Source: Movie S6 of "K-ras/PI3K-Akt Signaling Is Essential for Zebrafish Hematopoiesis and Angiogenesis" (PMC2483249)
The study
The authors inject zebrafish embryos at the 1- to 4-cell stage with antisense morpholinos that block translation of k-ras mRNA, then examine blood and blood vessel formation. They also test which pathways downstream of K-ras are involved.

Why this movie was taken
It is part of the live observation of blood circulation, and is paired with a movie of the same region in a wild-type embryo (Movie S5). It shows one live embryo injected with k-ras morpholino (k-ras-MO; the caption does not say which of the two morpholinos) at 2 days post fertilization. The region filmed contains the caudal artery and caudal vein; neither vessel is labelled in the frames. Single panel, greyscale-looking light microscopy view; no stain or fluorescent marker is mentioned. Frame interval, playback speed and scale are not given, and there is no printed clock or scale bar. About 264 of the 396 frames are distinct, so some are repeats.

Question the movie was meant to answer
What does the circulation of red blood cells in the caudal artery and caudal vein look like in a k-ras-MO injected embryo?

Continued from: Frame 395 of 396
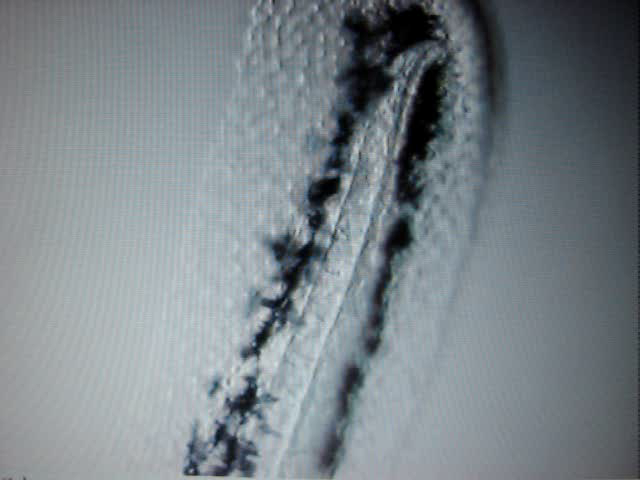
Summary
In a wild-type zebrafish at 2 days, the heart drives primitive erythrocytes tailward through the caudal artery and back through the caudal vein. Visible flow needs enough erythrocytes, open and connected vessels, and a pumping heart.

In this k-ras morphant the loop works but carries few cells. From frame 1 to 395, single red cells moved tailward along the ventral edge of the notochord (artery) and trunkward among the branched melanophores (vein), turning just short of the bend. On average about three were visible in the artery, from none to seven, and about one in the vein, where pigment hides some. Traffic was densest around frames 58–128 and thinnest in frames 184–217, with no lasting trend. Cells stood out together about every 16–17 frames, probably with the heartbeat. No cells piled up or leaked, and the rest of the tail only drifted with the camera. Real durations are unknown.

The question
Answered for this embryo: red cells circulate in both vessels, but only a few. Examples are the arterial cells in frames 14–25 and 295–310 and the venous cells in frames 202–212 and 299–310. The wild-type partner carries a dense, nearly continuous stream instead; moving cells disturbed about a quarter to a third of vessel samples there against about 8% here, although magnification differs. The flow argues against closed main vessels or a stopped heart. Low red-cell content fits best: in gata1 morphants with fewer red cells, caudal artery flow was maintained (PMC10721208). The movie cannot show whether cells were made in smaller numbers, lost or held elsewhere, nor prove that K-ras loss is the cause.

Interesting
The pulse may be slow. The rhythm here, about 16–17 frames, matches the heart in a companion k-ras morphant, while the wild-type tail shows a faster rhythm of roughly 8–11 frames. The monitor picture renews only about every five frames and playback speed is unknown, so this is uncertain. High-speed filming of hearts in matched siblings would test whether K-ras loss also slows the heart.

Moving cells were found only in the artery and vein. In the wild type, they also pass through vessels between the muscle segments. That could mean unopened branches in the morphant, too few cells to enter them, or a field too near the tip. Angiography or an endothelial reporter would separate these.

The moving cells also settle the tail's orientation: the branched melanophores are ventral, the compact row dorsal. The wild-type tail likewise has a more continuous dorsal stripe and an irregular ventral one, so the difference is probably normal patterning. The bend near the tip is clear but unexplained; positioning, toxicity or a notochord defect could cause it. Control morphants and mRNA rescue would distinguish these.

